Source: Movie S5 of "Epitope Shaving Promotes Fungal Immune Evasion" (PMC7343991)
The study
The authors grow the fungal pathogen Candida albicans in glucose, with or without lactate, and examine how secreted exoglucanase, an enzyme that cuts β-glucan, relates to β-glucan exposure on the cell surface and to encounters with immune cells.

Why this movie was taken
It belongs to the inhibitor experiments. Wild-type C. albicans (SC5314) was grown in glucose plus lactate with castanospermine, an exoglucanase inhibitor (1 µM in the methods), inactivated with thimerosal, and mixed at 3 yeast per macrophage with mouse bone marrow-derived macrophages. The frames are single-panel, greyscale transmitted light, with no fluorescent marker, printed clock or scale bar. The methods give 2-min intervals for 2 h and the caption says first 2 h, but the file has 45 frames, so the exact frame spacing is unsure. The condition comes from the caption; nothing in the frames confirms it, and the caption of Movie S6 names the same condition.

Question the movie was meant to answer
How do macrophages interact with yeast grown this way, and do they engulf them, how many and when?

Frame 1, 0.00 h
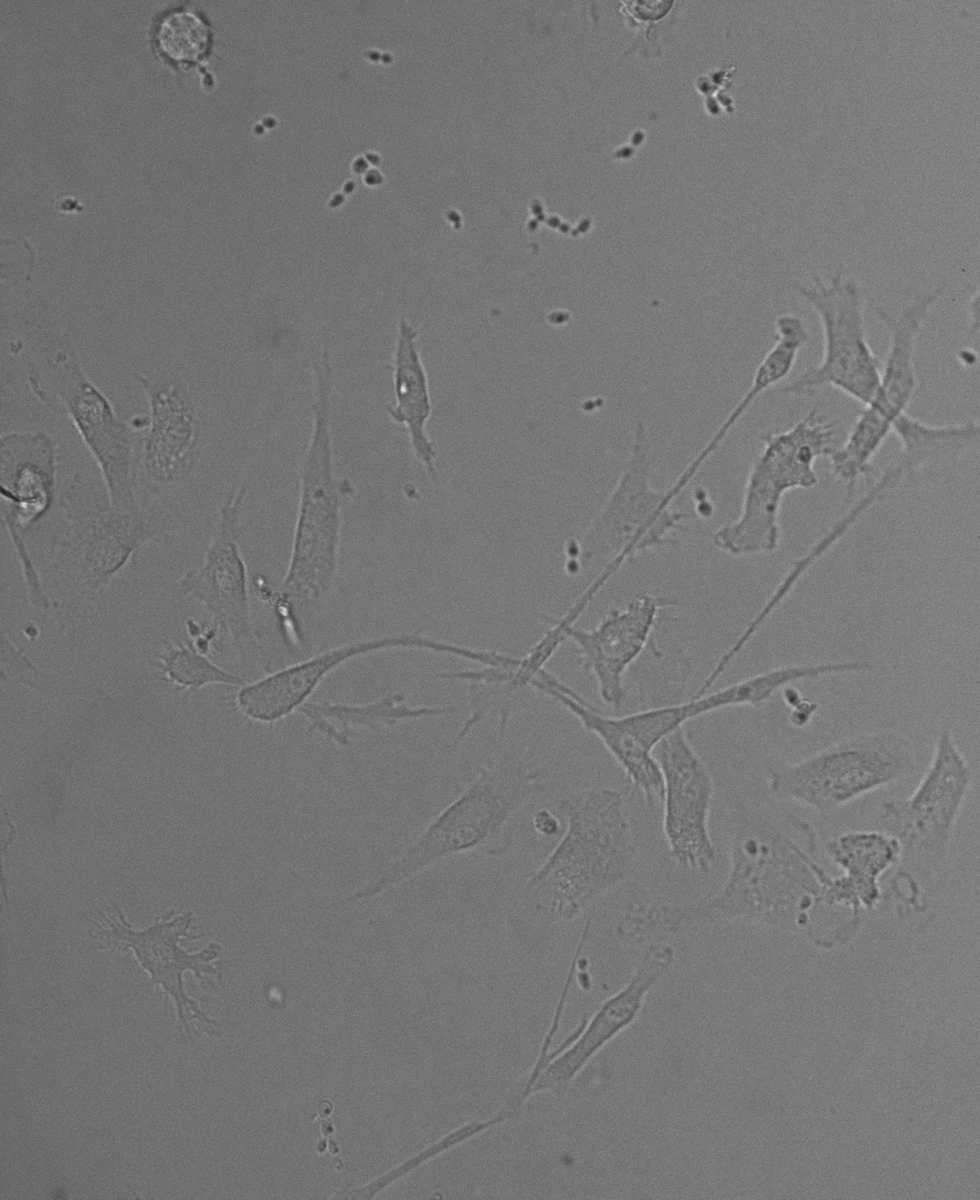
Two partners share this dish: mouse bone marrow-derived macrophages, spread and crawling on the substrate, and small budding *Candida albicans* yeast, lying as pairs and short chains. Macrophages normally find such prey by extending protrusions, bind it through receptors such as Dectin-1, which recognises β-glucan, and then drive actin-rich membrane around it to form a phagosome. Mannan covers much of the β-glucan, and in the paper's framework lactate-grown cells also secrete exoglucanase that trims what is exposed. Castanospermine should block that trimming, so the yeast probably present more ligand; the test is whether macrophages capture them readily. Thimerosal-killed yeast cannot grow or form hyphae, so later changes in their position should reflect macrophage action or passive drift.

At this moment most yeast are still free, many in the nearly macrophage-free area beyond the main group. The macrophages are adherent and many are polarised, some drawn into long thin processes, others bearing spiky or ruffled margins that suggest active probing. A few yeast already lie against cells, including the chain beside the rounded macrophage and the cluster near a small spiky one. One fringed macrophage holds a dark round body near its edge, possibly an early capture, but transmitted light cannot separate engulfed from surface-bound yeast.

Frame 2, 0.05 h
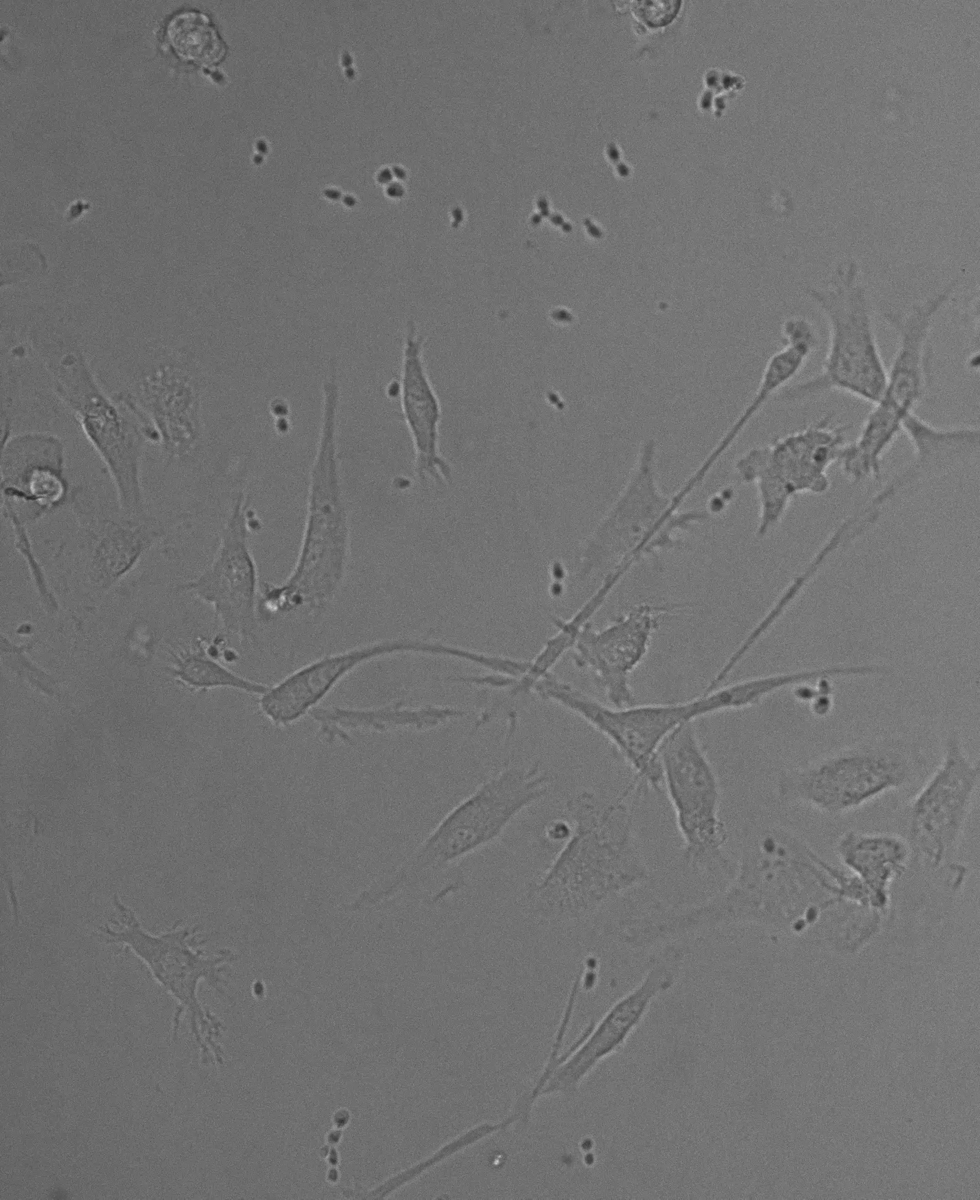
The macrophages are remodelling their edges within minutes while yeast are still settling around them. The fringed macrophage shows this best: it pulls in its broad trailing lobe, bunches up and pushes a blunt new protrusion toward a nearby yeast pair, which it has not clearly touched. Such a switch probably reflects actin assembly at the new front and myosin-driven contraction behind. Its dark body, plus a second smaller one, keeps its place within the cell as it reshapes, strengthening the case for carried cargo, though firm surface binding or a native vacuole remains possible.

The tall, tapered macrophage has widened its base onto the neighbouring bright particles, probably an early capture, but closure of a phagosome cannot be seen.

Free yeast pairs tumble, and several new ones come into focus beside macrophages, including the slim spindle-shaped one. Because these killed yeast cannot move themselves, settling and drift are still delivering prey, and many remain unbound.

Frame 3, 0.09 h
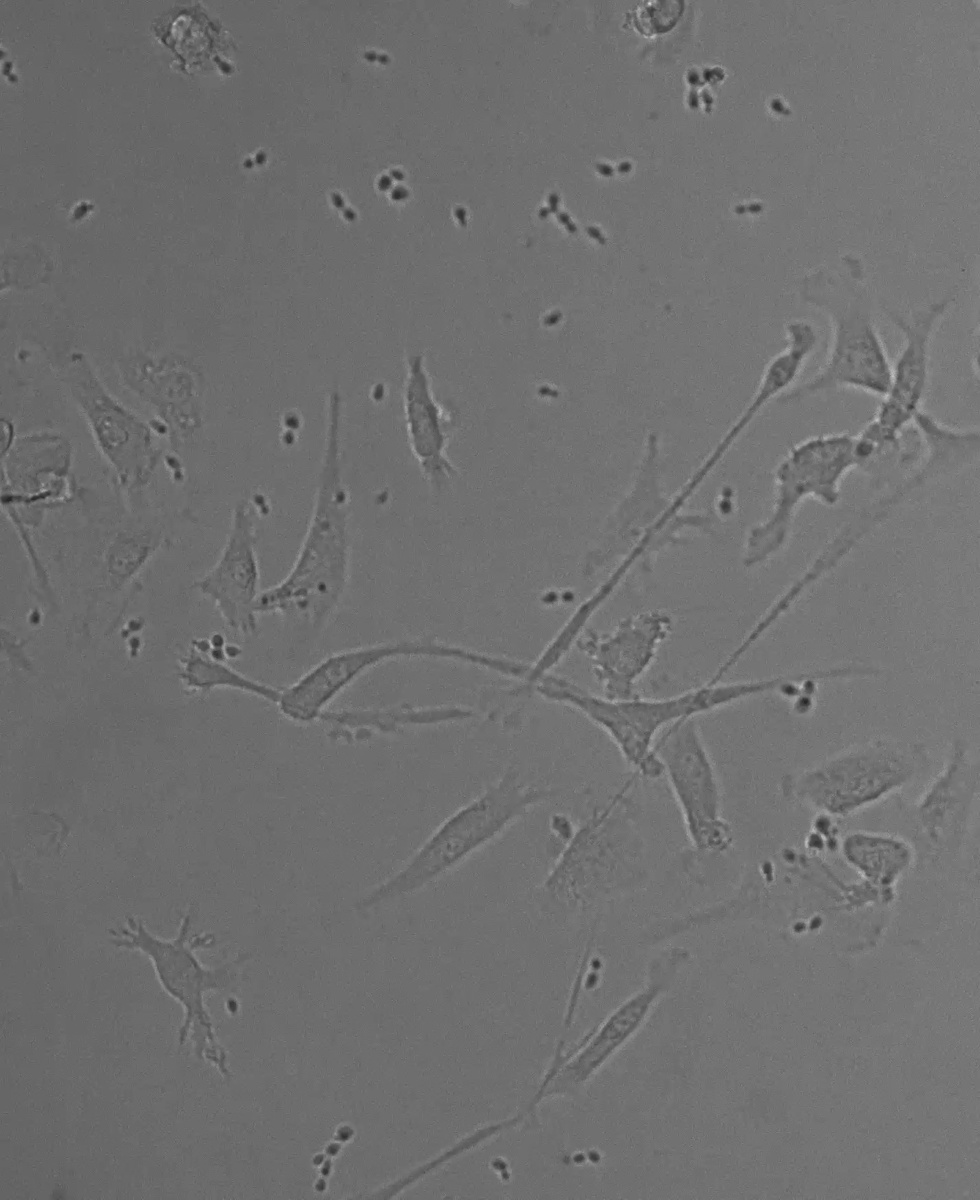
One macrophage has now gathered prey while most are still searching. Where the tall macrophage's widened base met the bright particles, a row of about six yeast-sized dark bodies now lies along and within that base, reaching toward the neighbouring cell. The bright particles are gone, so they were probably settling yeast seen out of focus and caught as they landed. Early phagocytosis fits, though closure cannot be seen.

The fringed macrophage has polarised, probably by actin assembly, drawing its spiky margin into a smooth body and driving out a long, broad-tipped lamella. That front runs past the neighbouring yeast pair without contact, so ordinary exploratory crawling explains it as well as pursuit. The larger dark body is now in the narrow neck at its rear, beside the adjoining cell, so its owner and internalisation are uncertain.

Other contacts are increasing. A three-yeast group touches the process of the branched macrophage, and the small spiky cell has a blunt, ruffled front against its cluster. Drift could bring these yeast in, and none of them is visibly enclosed.

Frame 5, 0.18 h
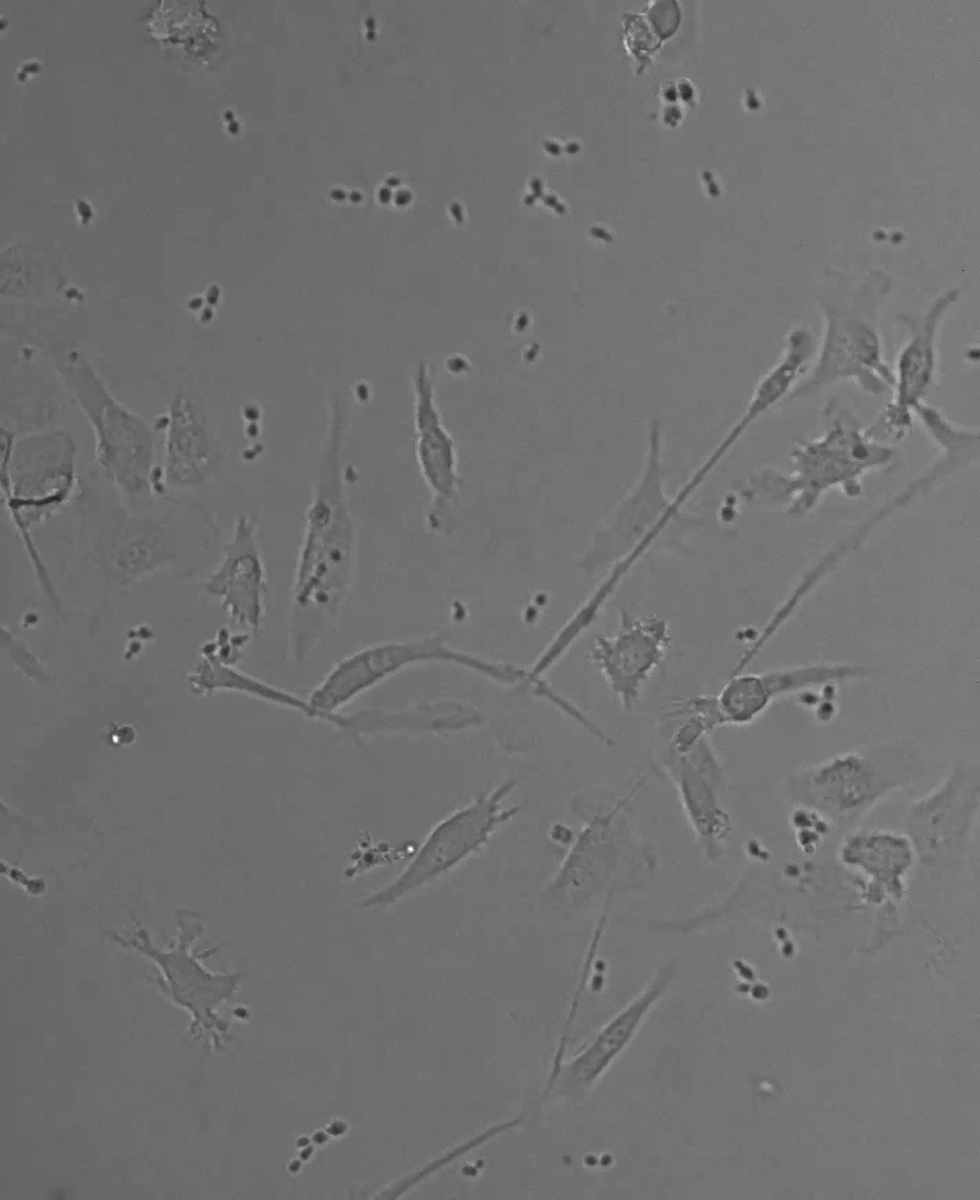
The macrophages are pulling back and re-extending, and this remodelling is beginning to show which cell owns which cargo. The branched macrophage lets go of its long arm toward its neighbour, then gathers into a dense, rounded body with short retraction fibres, probably as adhesions release and myosin contracts the cell. The three-yeast group beside its remaining process is not drawn in, so contact has not yet led to visible uptake.

The fringed macrophage gives up its long lamella and turns spiky again as it draws away from the adjoining cell. The larger dark body moves with it, out of the neck and into the main cell area, which weakens my doubt about its owner; internalisation remains unproven.

The tall macrophage pulls its base free of its neighbour and becomes a spindle, and the row of dark bodies is drawn up with it. Moving with the retracting cell favours phagosomes over yeast stuck to the dish, though surface-bound yeast could look similar. Higher up, a free yeast first touches its flank, and then a rimmed body clearly wider than a yeast sits at the same edge, possibly a phagocytic cup. Many yeast remain free.

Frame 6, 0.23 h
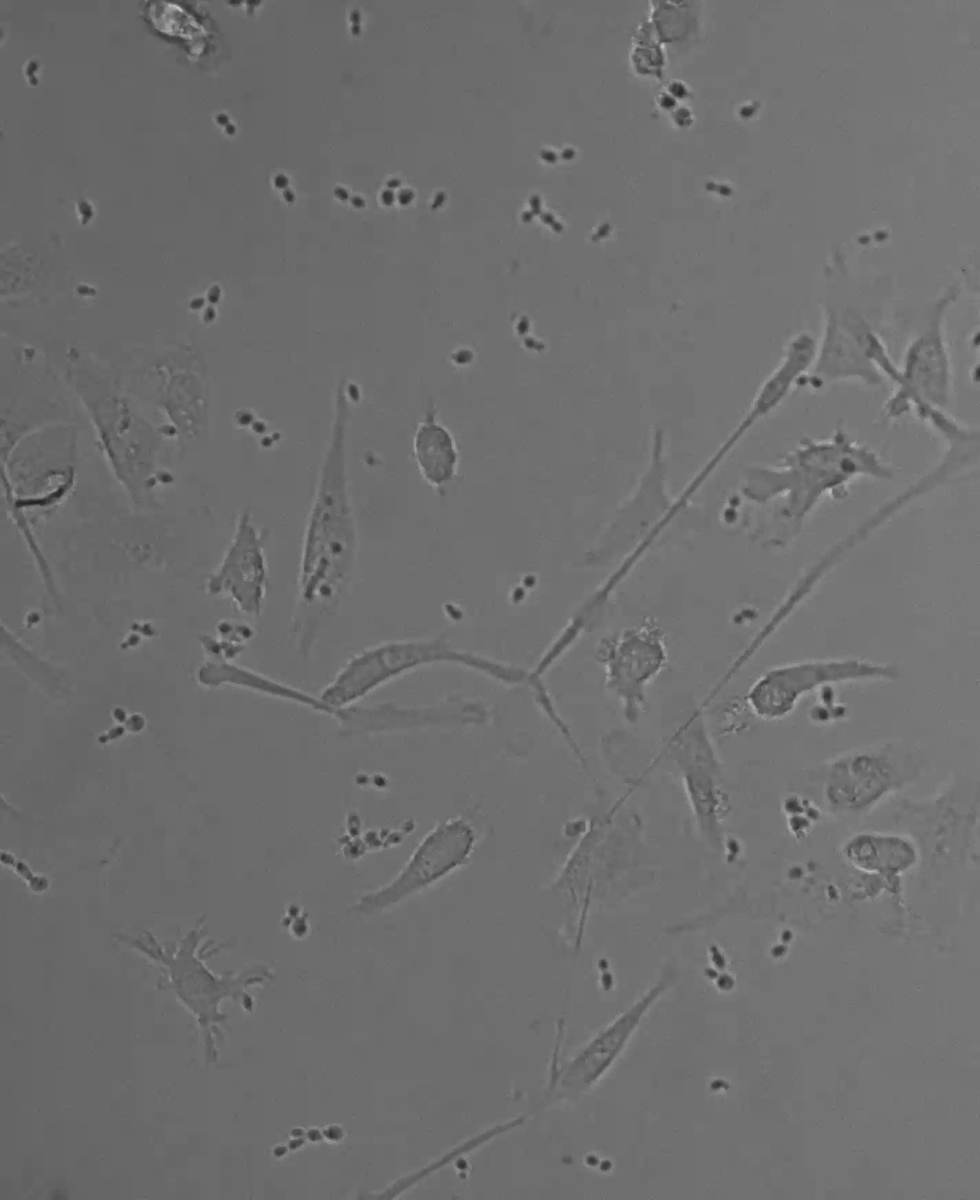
Most macrophages are still finishing retractions, but the spindle one probably completes an uptake. The rimmed body at its flank is gone, and a plain dark body the size of a small yeast sits inside the outline in its place, beside a smaller one that was there from the start. A cup closing over the yeast that touched this flank would explain the change, while the row of earlier bodies stays in the lower half of the cell.

The branched macrophage moves its rounded body away from its former neighbour and pours cytoplasm into the process ahead, which thickens. Only a faint granular patch stays behind, probably trailing membrane whose adhesions are giving way. The thickened process runs beside the three-yeast group without engulfing it, so proximity alone is not triggering visible uptake. The slim spindle-shaped cell shortens into a compact oval, consistent with actomyosin contraction.

The fringed macrophage pushes a firmer lobe up to the yeast pair. The pair stays outside, while the larger dark body remains within the cell outline, which favours cargo, though not proven internal. At the lower left, a spiny macrophage reaches a branch alongside a single yeast, perhaps early binding. Most yeast remain free.

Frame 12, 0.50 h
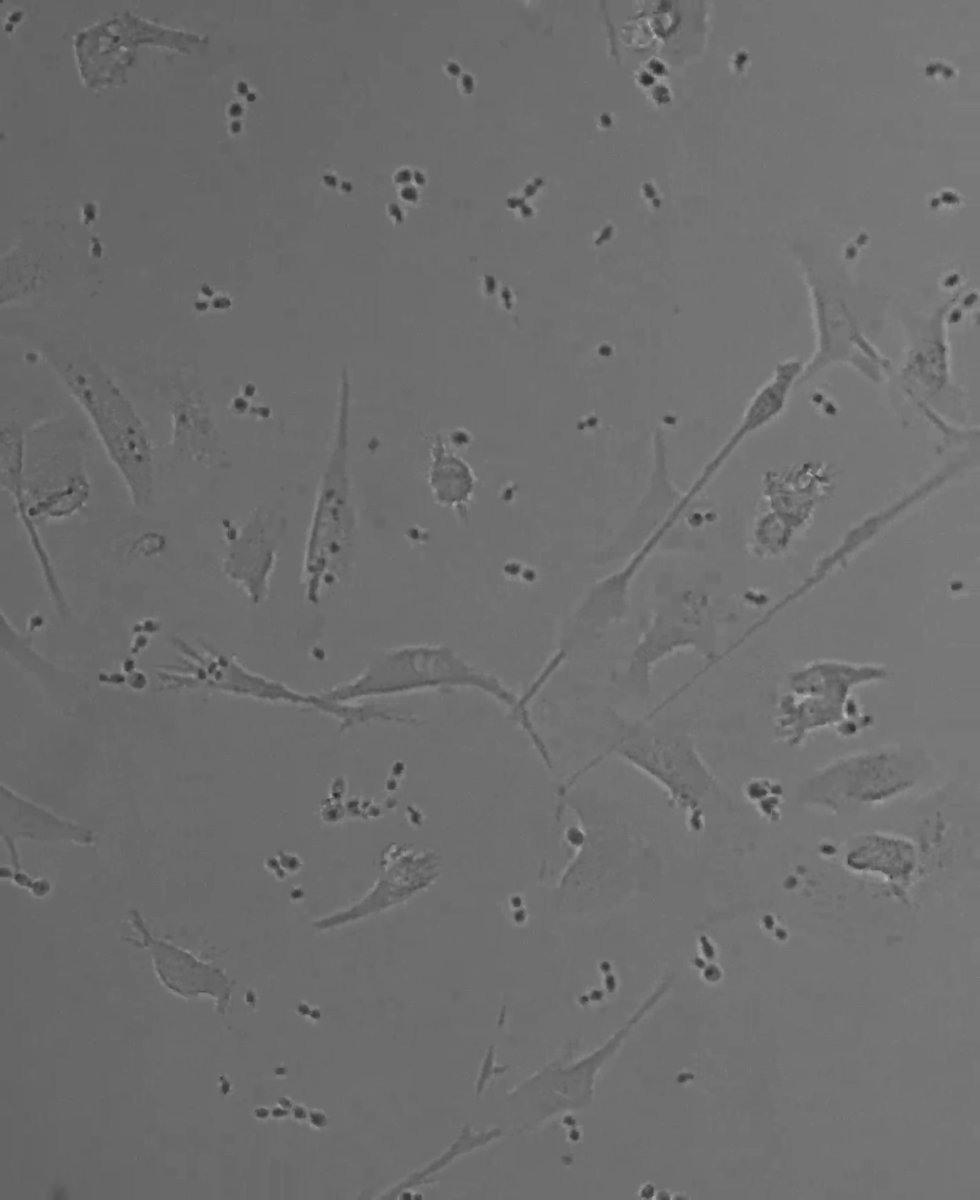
Contact is turning into probable ingestion in the elongated macrophage near the left border. A yeast pair lies outside its flank, then sits in a lens-shaped swelling of that edge, and within two or three recorded steps dark bodies of the same size lie inside. On the opposite flank a second pair meets the margin and is likewise replaced by dark bodies inside. Two sequences of contact, swelling and inclusion fit actin-driven cups closing, although yeast over or under the cell could look similar.

Elsewhere macrophages grip without ingesting. The tapered cell below the branched macrophage retracts and shifts its narrow end, and the yeast at its tip travel with it, which favours receptor-mediated tethering over chance proximity. The branched macrophage swings a thick new lobe round to the three-yeast group, perhaps because contact redirected actin assembly, but the yeast remain distinct at its edge. The club-ended process splays into fingers, and its yeast cluster now sits among them, a plausible capture that overlap could also explain.

The fringed macrophage rounds up and pushes a frilled front away from the yeast pair, and the spiny lower-left cell leaves its single yeast outside, weakening my suggestion of binding. Many yeast remain free.

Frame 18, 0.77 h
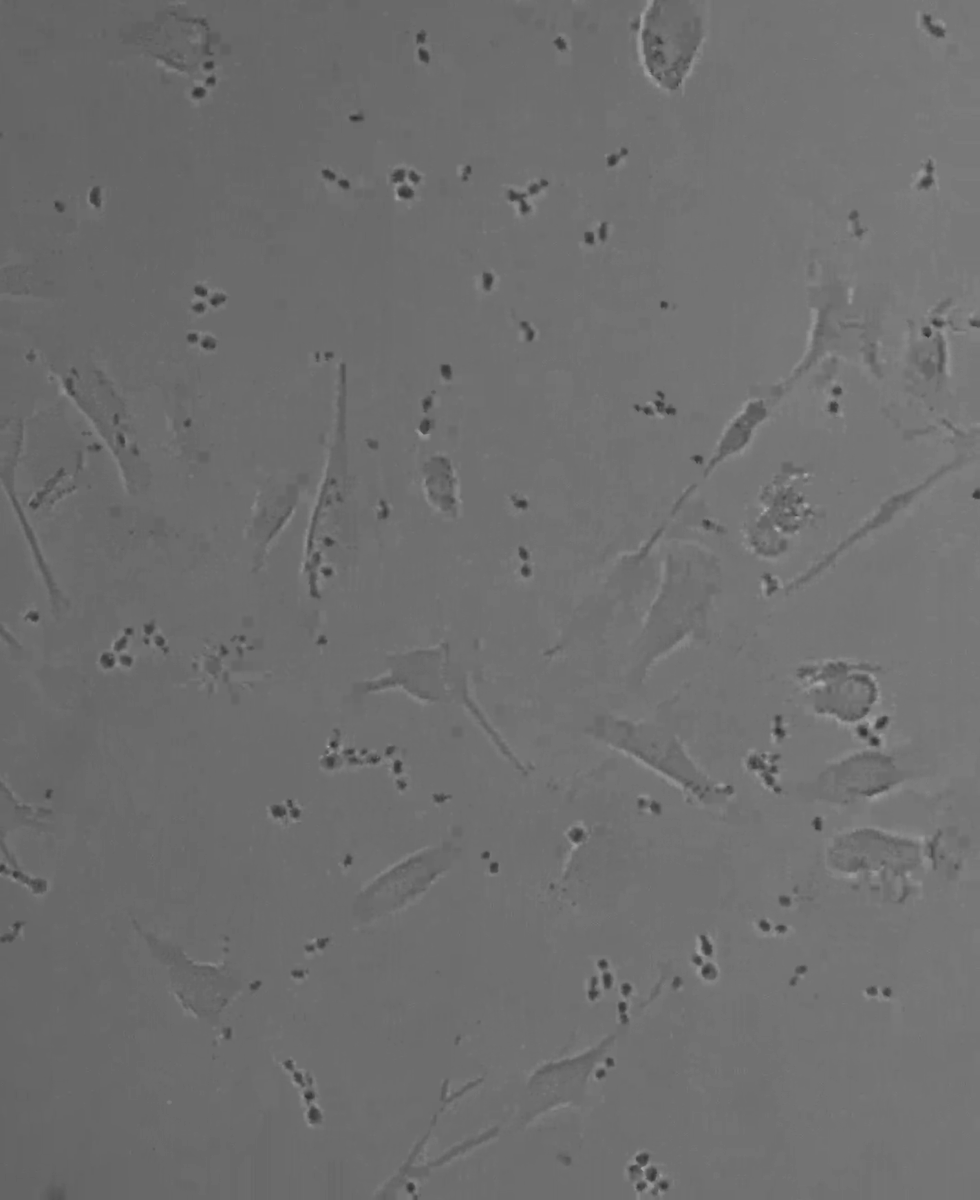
Another macrophage moves from contact to probable ingestion. The cell at the upper border advances onto the yeast cluster beside it and changes from a compact, ruffled form into a smooth oval. Those yeast meet the leading tip and are no longer distinct outside it, and dark bodies lie within its outline. Receptor-driven actin extension followed by phagosome closure would explain this, though yeast held over or under the cell could look the same. The spindle cell and the elongated cell near the left border keep their dark bodies throughout, as expected of retained cargo.

Elsewhere, contact is still not enough. The splayed, club-ended structure separates from the elongated macrophage beside it and shrinks to a small spiky patch, so it was a separate cell or a shed fragment. Its yeast still sit among the fingers partway through, but end at the patch's edge, so they are held at most. The tapered macrophage's yeast pair drops a short gap ahead of its tip and then lies against it again, a loose tether. A long process retracts until its tip meets a yeast group. Many yeast remain free.

